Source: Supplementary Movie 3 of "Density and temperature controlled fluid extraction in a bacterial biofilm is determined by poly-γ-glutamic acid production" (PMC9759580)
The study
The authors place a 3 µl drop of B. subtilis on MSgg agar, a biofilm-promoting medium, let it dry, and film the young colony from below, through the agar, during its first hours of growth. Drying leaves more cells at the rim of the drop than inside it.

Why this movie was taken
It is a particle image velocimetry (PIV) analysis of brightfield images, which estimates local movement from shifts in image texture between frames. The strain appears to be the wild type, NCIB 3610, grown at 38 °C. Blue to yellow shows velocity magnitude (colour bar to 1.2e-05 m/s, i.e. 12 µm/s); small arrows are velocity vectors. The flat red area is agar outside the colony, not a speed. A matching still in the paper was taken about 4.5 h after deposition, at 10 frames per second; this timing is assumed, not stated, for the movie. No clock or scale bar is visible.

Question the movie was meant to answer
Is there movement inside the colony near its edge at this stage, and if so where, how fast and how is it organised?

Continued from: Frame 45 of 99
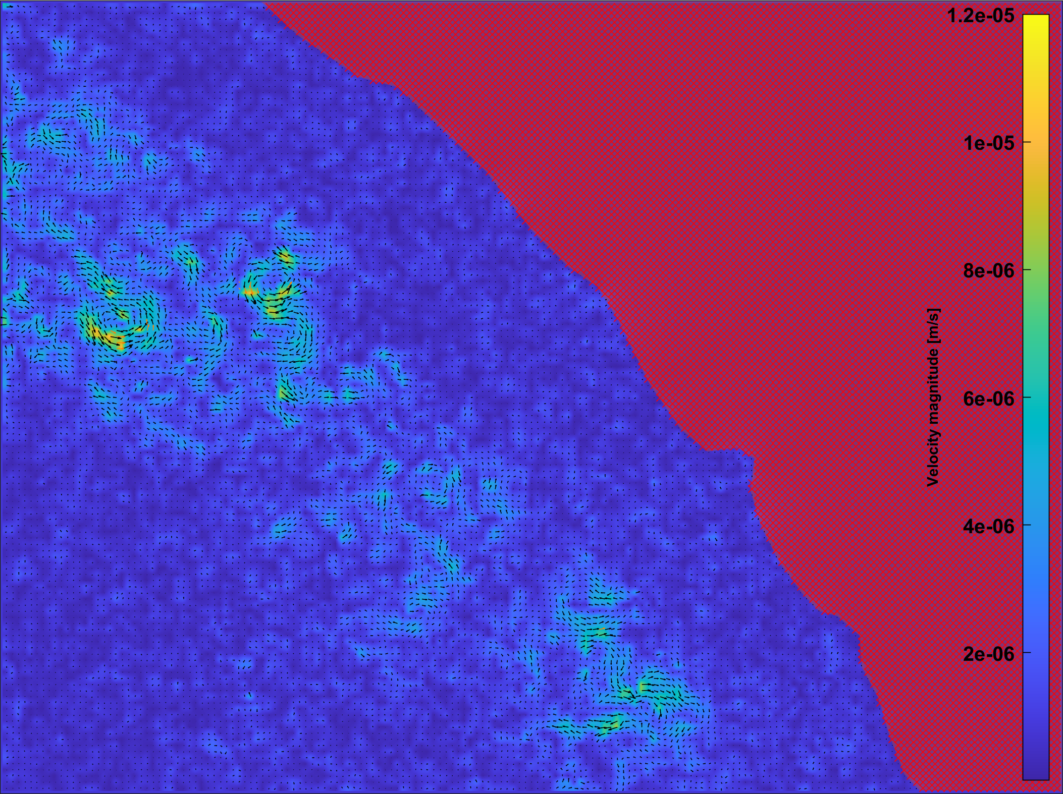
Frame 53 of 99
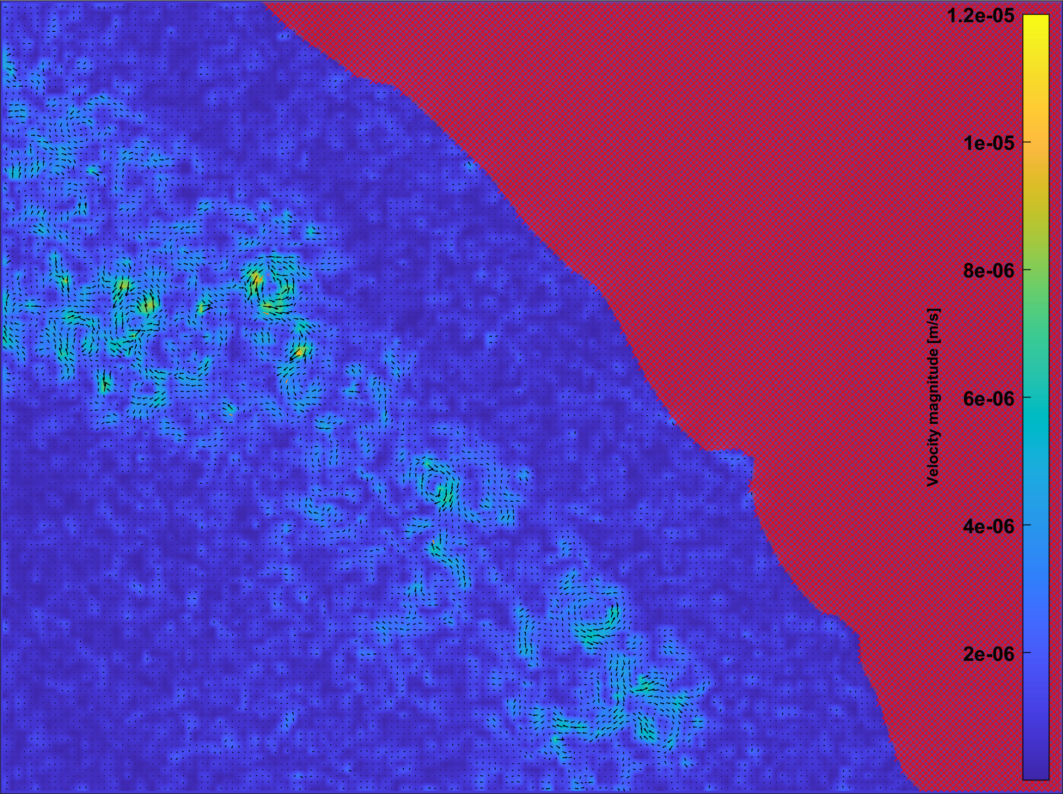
The swimming cells deep in the band let their shared circuit lose its outline. Its ring peaks near 9–10 µm/s, then loosens, briefly regathers as a partial loop and ends as short streams with isolated spots near 8 µm/s, all within 0.8 s at the assumed frame rate. Net rotation weakens but is still present. The fast spots suggest the flagella are still driving the cells. Once rods point different ways their thrusts partly cancel, so PIV, which averages over groups of cells, can read slower flow without any cell slowing.

On the outer side, the vortex slows to a rounder ring, breaks, then closes again in place at about 6–9 µm/s, still beside the opposite circulation. The long-lived ring near the margin draws back into a curved circuit around a slow centre, at much the same spin throughout, while its neighbour stays branched. The deep loosening shows that local depth or density would not be enough to keep a circuit closed. Recovery in place with the same sense elsewhere fits anchoring, or simply a flow that remembers its direction longer than its outline.

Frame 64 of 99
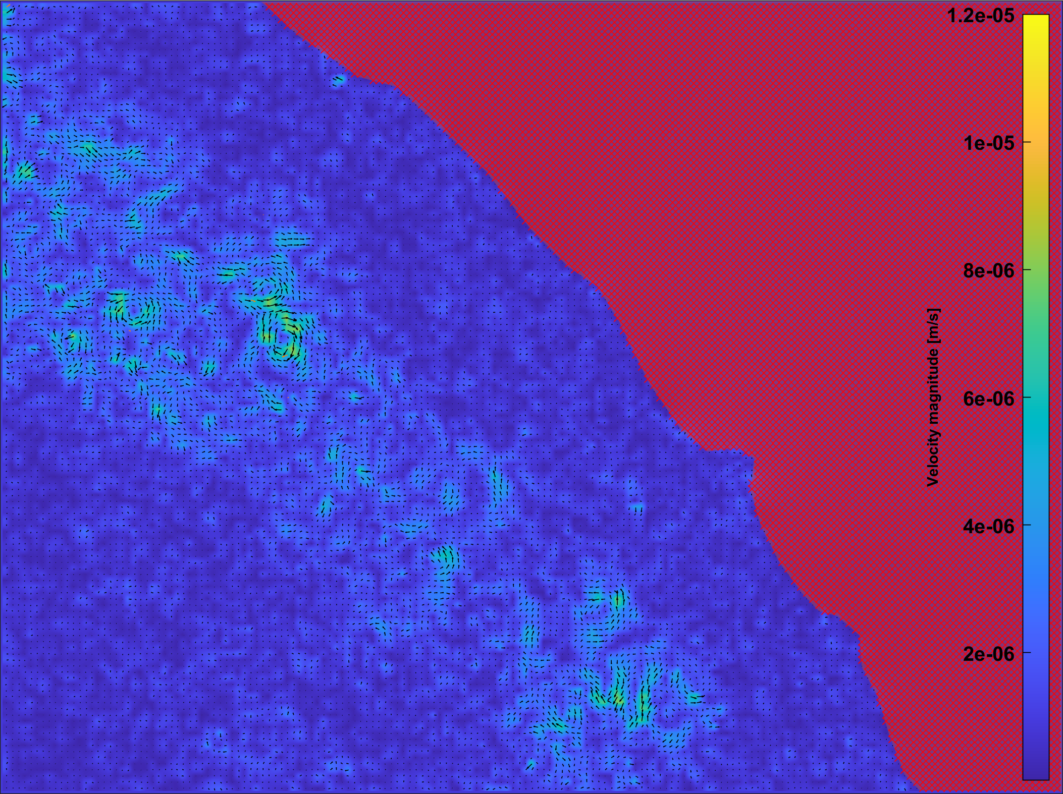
The swimming cells on the band's outer side pass the lead from one vortex to its counter-rotating partner. The upper loop opens within about 0.2–0.4 s (assumed frame rate) as an elongated circuit takes shape about one ring-width away along the band. That circuit loosens, closes again, then tightens into a compact ring at about 8 µm/s. It turns opposite to the loop beside it and occupies the site of the first outer vortex, with that vortex's sense, so the old loop has not moved. The two share a flank whose stream serves both, rather as B. subtilis vortices alternate in sense in pillar arrays (PMC6203773). Reappearance at the first site with the first sense strengthens local anchoring, although pairing alone could also place it there.

Elsewhere, outlines stay broken. The deep cells form passing streams, lose most of their rotation, and end with a curved fragment at about 6–8 µm/s that begins to restore it. Near the margin, the long-lived ring shrinks to hooks around a small, steadily turning core, as its neighbour gathers short, side-by-side streams reaching about 8 µm/s. The band itself keeps its place.

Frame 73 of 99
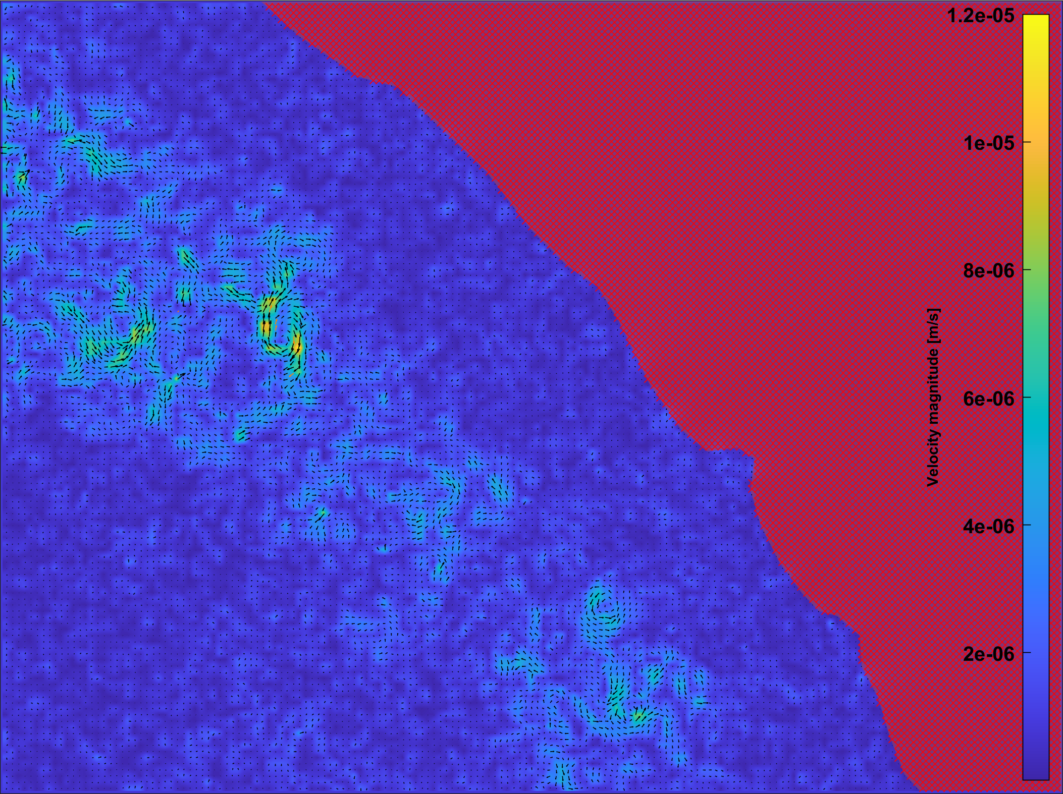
The swimming cells on the band's outer side keep the vortex at the first site going and drive it harder. Its ring lengthens around a slow core, opens into two offset flanks, then joins through a hairpin into a narrow, nearly closed circuit, with flanks rising to about 10 µm/s over 0.9 s (assumed frame rate) while its spin stays nearly constant. Stretching probably aligns more rods along each flank, so their thrust adds up, though a wetter or denser patch could do the same.

Deep in the band, scattered streams bend into a chain, curl briefly into a loop, then straighten into an oblique jet at about 8 µm/s. A slower arc also forms along the quiet interior, as expected if that boundary resists flow and turns it sideways.

Near the margin, the long-lived ring rounds up again at about 4–6 µm/s beside its still-branched neighbour. It keeps its place and its sense, but is now narrower than the broad ring first seen there, so the site is steadier than the width of the loop it holds.

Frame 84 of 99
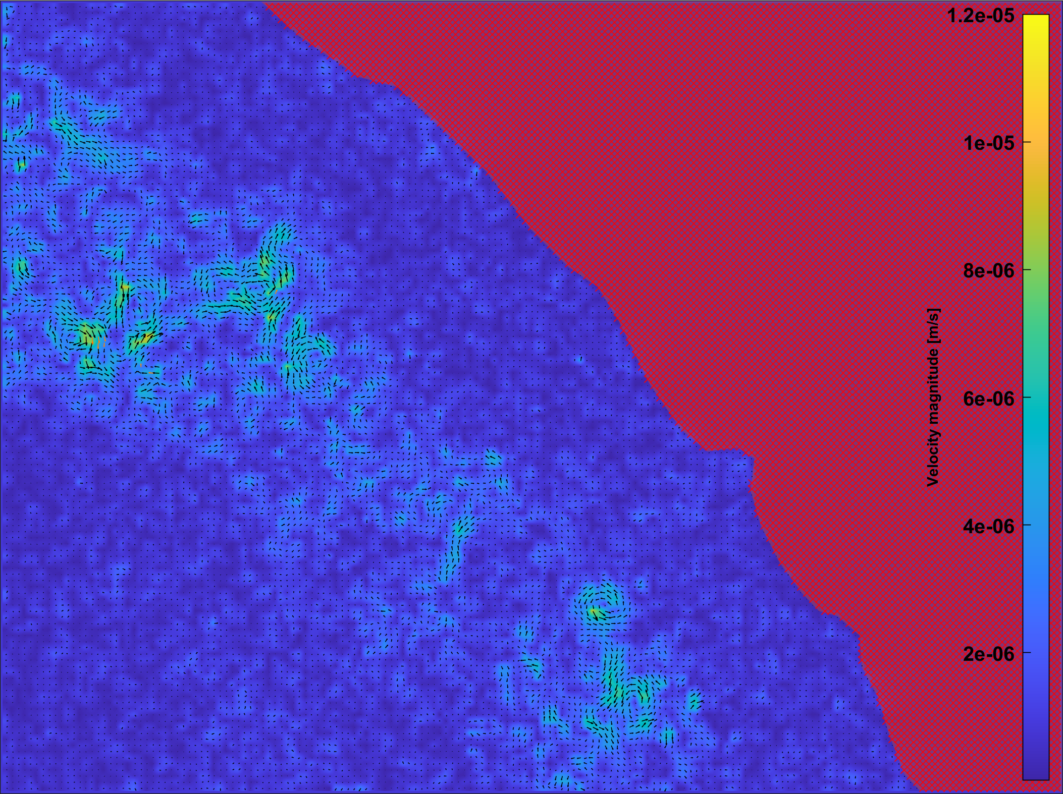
The swimming cells on the band's outer side lose their stretched circuit by opening it into a jet. The inner flank lengthens and stays near 10 µm/s, while the flank facing the colony edge pulls away within about 0.2–0.4 s (assumed frame rate). Beyond that departing flank, cells begin to turn in a small loop of the opposite sense, so the flow is handed to a new neighbour as the old vortex weakens. The jet then hooks over, kinks and splits into branched streams at mostly 6–8 µm/s. Alignment did not preserve rotation: close, opposed flanks probably sheared each other, and pushing swimmers tend to buckle a straight stream.

Deep in the band, the oblique jet curls into a U-shaped loop, breaks into an S-bend, and ends as fast patches at up to about 9 µm/s around a slow gap, still with some net rotation.

Near the margin, the long-lived ring flattens and weakens in outline, then rounds up in the same place as a small, tight loop, with a spot near 8 µm/s. Its neighbour briefly closes a loop, then reopens. Rotation kept in place strengthens the case for local anchoring here, though its cause remains unmeasured.

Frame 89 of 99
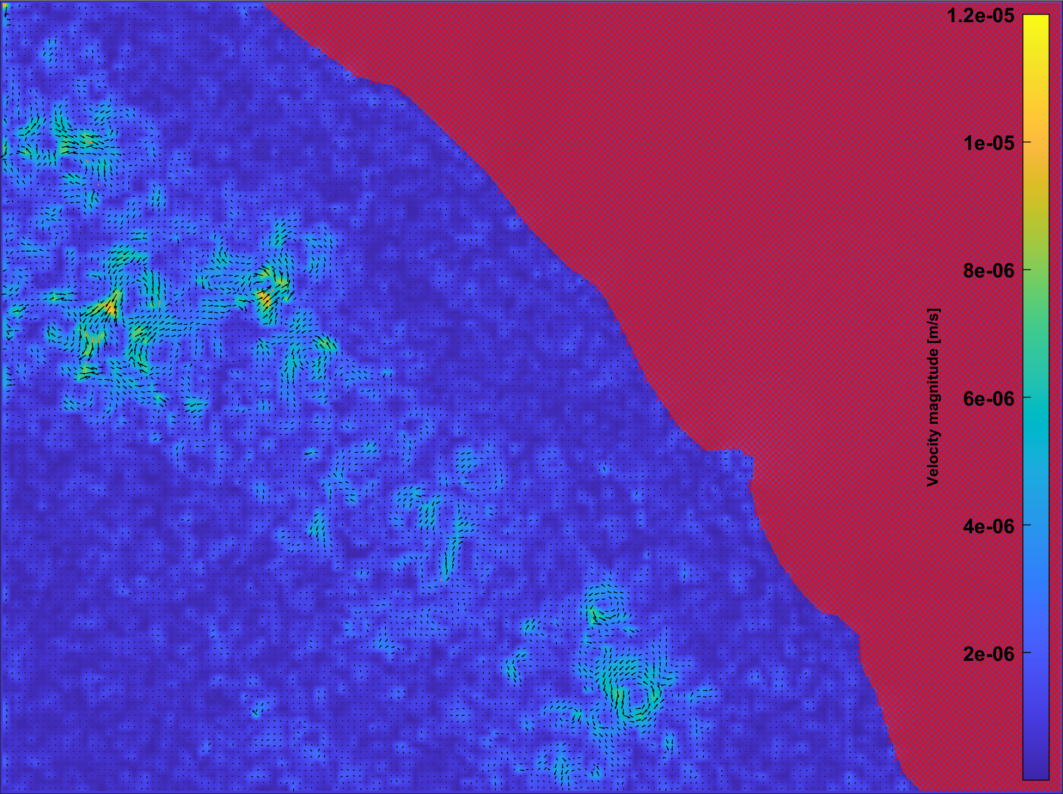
The swimming cells beside the long-lived ring near the margin now gather their branched streams into a fuller vortex. By the end of this 0.5 s interval (assumed frame rate) they circle a slow centre at about 5–7 µm/s, in the same sense as the older ring. That ring becomes small and lopsided and its outline opens, but its core keeps turning. Two like-turning vortices push against each other where they face, and a strip of opposite rotation separates them. Rotation may therefore be favoured across a shared permissive patch; the flows may also trade momentum, but one exchange cannot show that.

On the outer side, branched streams feed a junction that quickens to about 10–11 µm/s, so opening the old circuit was not a loss of flagellar drive. Rods probably align where the streams meet, adding their thrust. The small opposite loop toward the colony edge persists as a weak, incomplete circuit.

Deep in the band, crossing streams briefly round into a swirl, then rearrange as ragged arcs beside a fast patch; their net sense of rotation does not change.

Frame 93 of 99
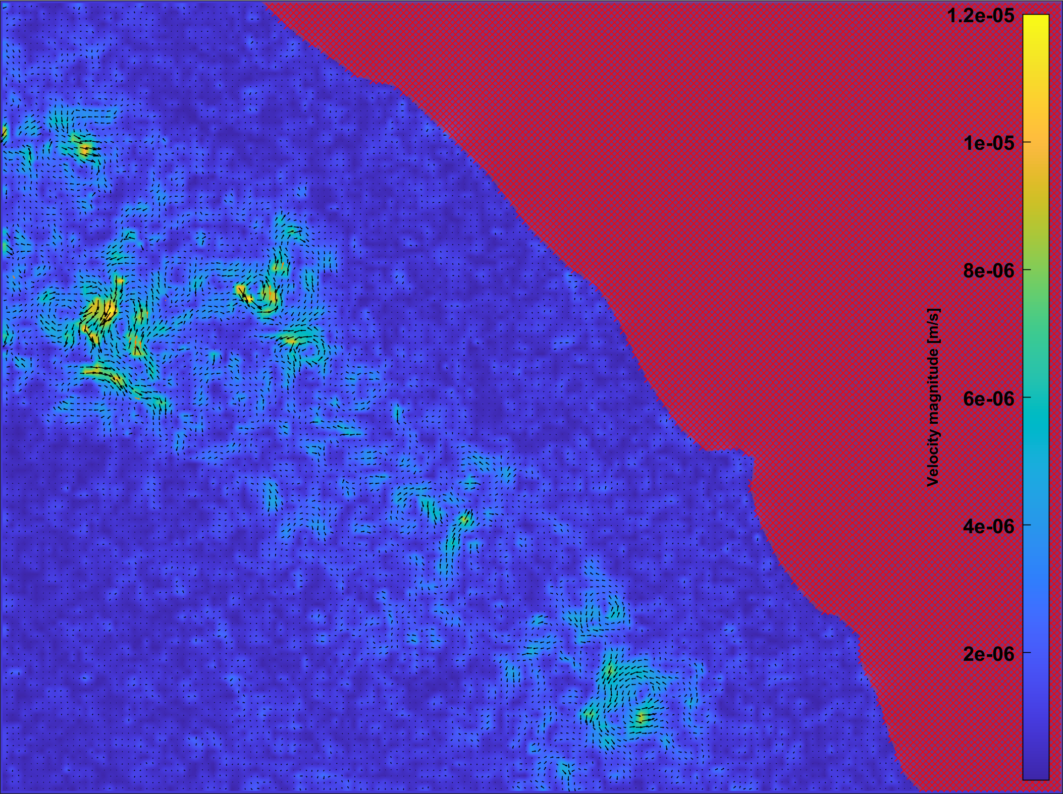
The swimming cells deep in the band pull their ragged arcs back into a strong, partly closed circuit. Over 0.4 s (assumed frame rate), one flank quickens to about 11 µm/s, and a curved stream forms along the quiet interior, then speeds up to 9–11 µm/s. Speed falls below about 2 µm/s just beyond that stream, so any cells there are barely carried along; matrix, jamming or too little fluid could hold them. The boundary therefore need not slow nearby swimmers, as the earlier slow arc had suggested, though it may still turn them.

A stream at about 5–6 µm/s links this region to the outer-side junction, then weakens as the junction's flow folds into a small hook at 9–10 µm/s, probably another buckled stream. Next to it, the small loop toward the colony edge keeps turning and gathers a faster upper flank.

Near the margin, the newer vortex becomes squarer and lopsided, with spots near 8 µm/s, and the older ring opens into an arc around a core that still turns. Both stay in place and keep one shared sense, which fits a patch that favours rotation although the outline varies.

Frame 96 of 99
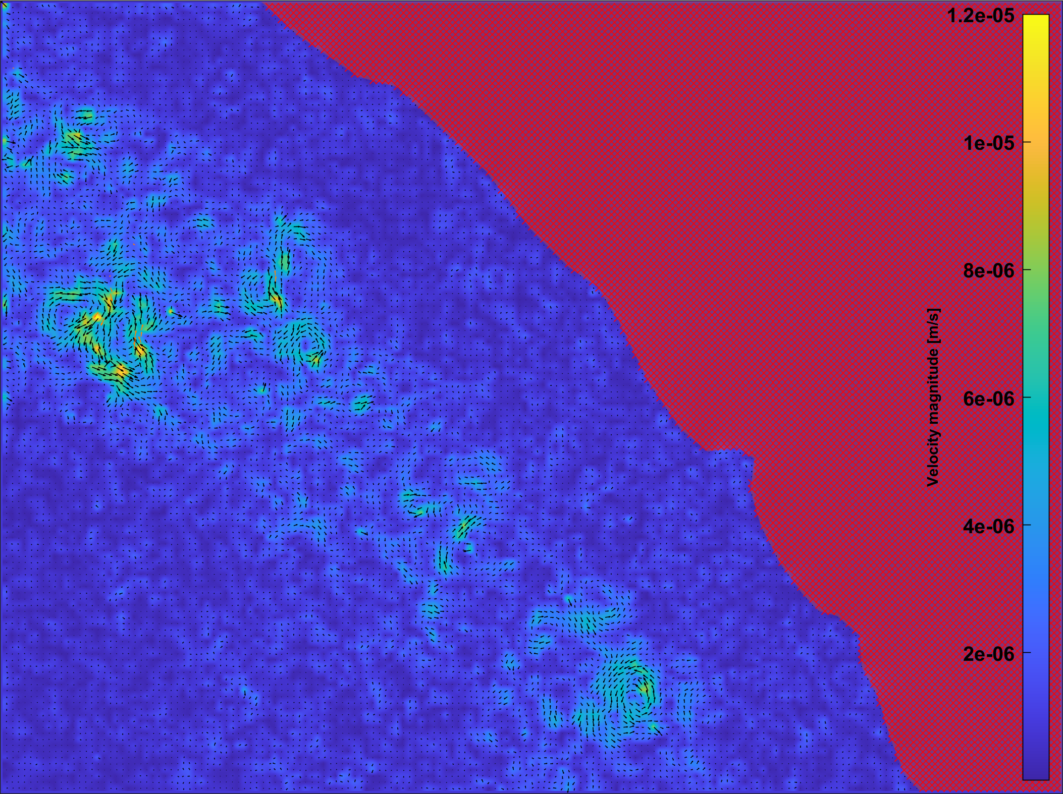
The swimming cells on the band's outer side complete a new ring. Within 0.1 s (assumed frame rate), their small hook unfolds into a straighter stream, and by the end of this 0.3 s interval the flow just beside it closes around a slow core, at about 5–6 µm/s with a spot near 9. The ring grows from the weak loop that had been turning there in the same sense for more than a second, so rotation came first and the closed outline followed.

Deep in the band, the stream along the quiet interior shortens and joins the two flanks at their base, giving a horseshoe-shaped circuit at 9–11 µm/s. Its inner flank also borders a slower curl turning the opposite way, so these neighbouring loops share one stream of aligned rods, rather like meshed gears.

Near the margin, the newer vortex rounds up at about 5–6 µm/s, while the older ring's arc flattens into a short stream. A small core still turns weakly there in the same sense, so the older vortex has shrunk and lost its outline rather than stopped.

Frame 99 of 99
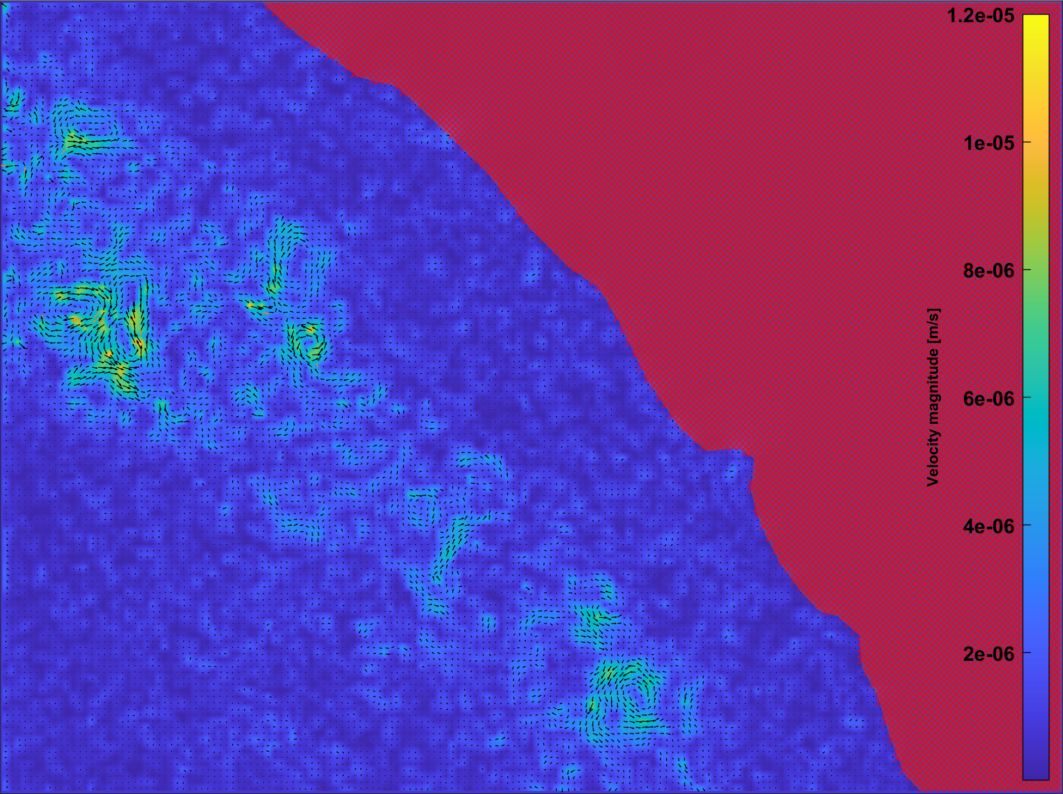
The swimming cells on the band's outer side strengthen their new ring. Its flanks draw together and quicken to about 9 µm/s within 0.2 s (assumed frame rate), and the circuit closes compactly around a slow core, probably as more rods align along it. Deep in the band the horseshoe's flanks crowd into its core and split into ragged streams at about 9 µm/s. The opposed flanks still turn strongly in the same sense, so the outline is lost more than the circulation. In mid-band, scattered patches join into one oblique stream at only about 4–6 µm/s, so order does not require speed.

Near the margin, the newer vortex turns lopsided, then rounds up again in place, while the older site has short streams around a small core that still turns the way the ring did at the start.

After roughly 10 s, the active band has hardly shifted although its fast patches have turned over repeatedly; edge advance cannot be judged from a probably fixed outline. Motile cells thus share the young colony with quiet zones. Their stirring probably mixes nutrients and cells locally, though that was not measured.

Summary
Motile *B. subtilis* cells stir a patchy band inside the young colony, between a quiet outer margin and a quiet interior. They probably swim in a dense, wet layer, where aligned rods and flagella-driven fluid carry neighbours into shared streams. Over about 10 s (10 frames per second, assumed for this movie), the band held its place. Its fast patches changed quickly, with half their memory lost in about 0.8 s, but its sense of rotation lasted longer, with half lost in about 3.5 s.

Near the margin, one site turned in the same sense throughout. Its broad ring at 0–2 s weakened and lost its outline by about 4.4 s, tightened to a much smaller loop by 8.3 s, and ended as a weak core beside a stronger, like-turning neighbour. On the outer side, a first vortex faded by about 2.3 s as a ring of opposite sense closed beside it. The first returned at its own site, with its original sense, by about 6 s, then opened into a jet while a third ring grew next to it. The deep patch kept one main sense although its circuit opened repeatedly and its rotation nearly vanished at about 6 s. Drive and rotation thus outlasted any closed outline. The agar outline is probably a fixed mask, so spreading cannot be judged.

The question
Yes: cells or fluid move inside the colony near its edge, in a band set back from it. Much of the band moves at about 2–5 µm/s, with streams and spots at 8–11 µm/s, while the margin and interior mostly read below 2 µm/s. Motion is organised as short streams, jets and vortices of both senses, without a common direction. Frames 1, 17, 45, 84 and 99 show the band, frames 17 and 99 the clearest rings, and frames 45 and 84 their opening or rearrangement.

The movie answers where, how fast and how organised clearly, but the cause only partly. PIV cannot identify flagella, and slow readings may include noise or poor texture. The speeds are several times below the 50–60 µm/s reported for *B. subtilis* collectively swimming in suspension (PMC6203773); a thin, crowded layer or PIV averaging could explain this.

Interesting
Rotation stays at particular sites with a fixed sense: about a sixth of the active band keeps one sense in at least 95% of frames, but almost none of the quiet margin does. The paper's vorticity movie of the same data (Movie 4) shows this where speed alone suggests rings vanishing. Confidence in persistence is high; in a local pocket of fluid or cell density as its cause, low to moderate. Longer films with height maps, and a flagellin (*hag*) mutant as a no-swimming control, would help.

Neighbouring vortices often turn in opposite senses and share a flank, as in pillar arrays of swimming *B. subtilis* (PMC6203773). Ring widths vary about threefold, even at one site: the fastest flow near the margin narrowed from roughly 45 to 15 µm across, using a scale inferred from speed and vorticity. A single preferred size is therefore not supported. Confidence in pairing is moderate. Velocity correlation lengths should be compared across agar wetness and cell density.

Fast streams run directly beside the quiet interior, and the outer margin stays quiet although drying leaves the rim crowded. In the paper's brightfield Movie 2, a motionless rim encloses an interior that moves throughout, so the quiet interior seen here is not general. Matrix-bound cells, jamming or thin fluid could separate these zones. Confidence in the pattern is high, in its cause low. Dual *hag* and *tapA* reporters, fluorescent beads to trace fluid, and matrix mutants (*epsH*, *tasA*) could distinguish these.

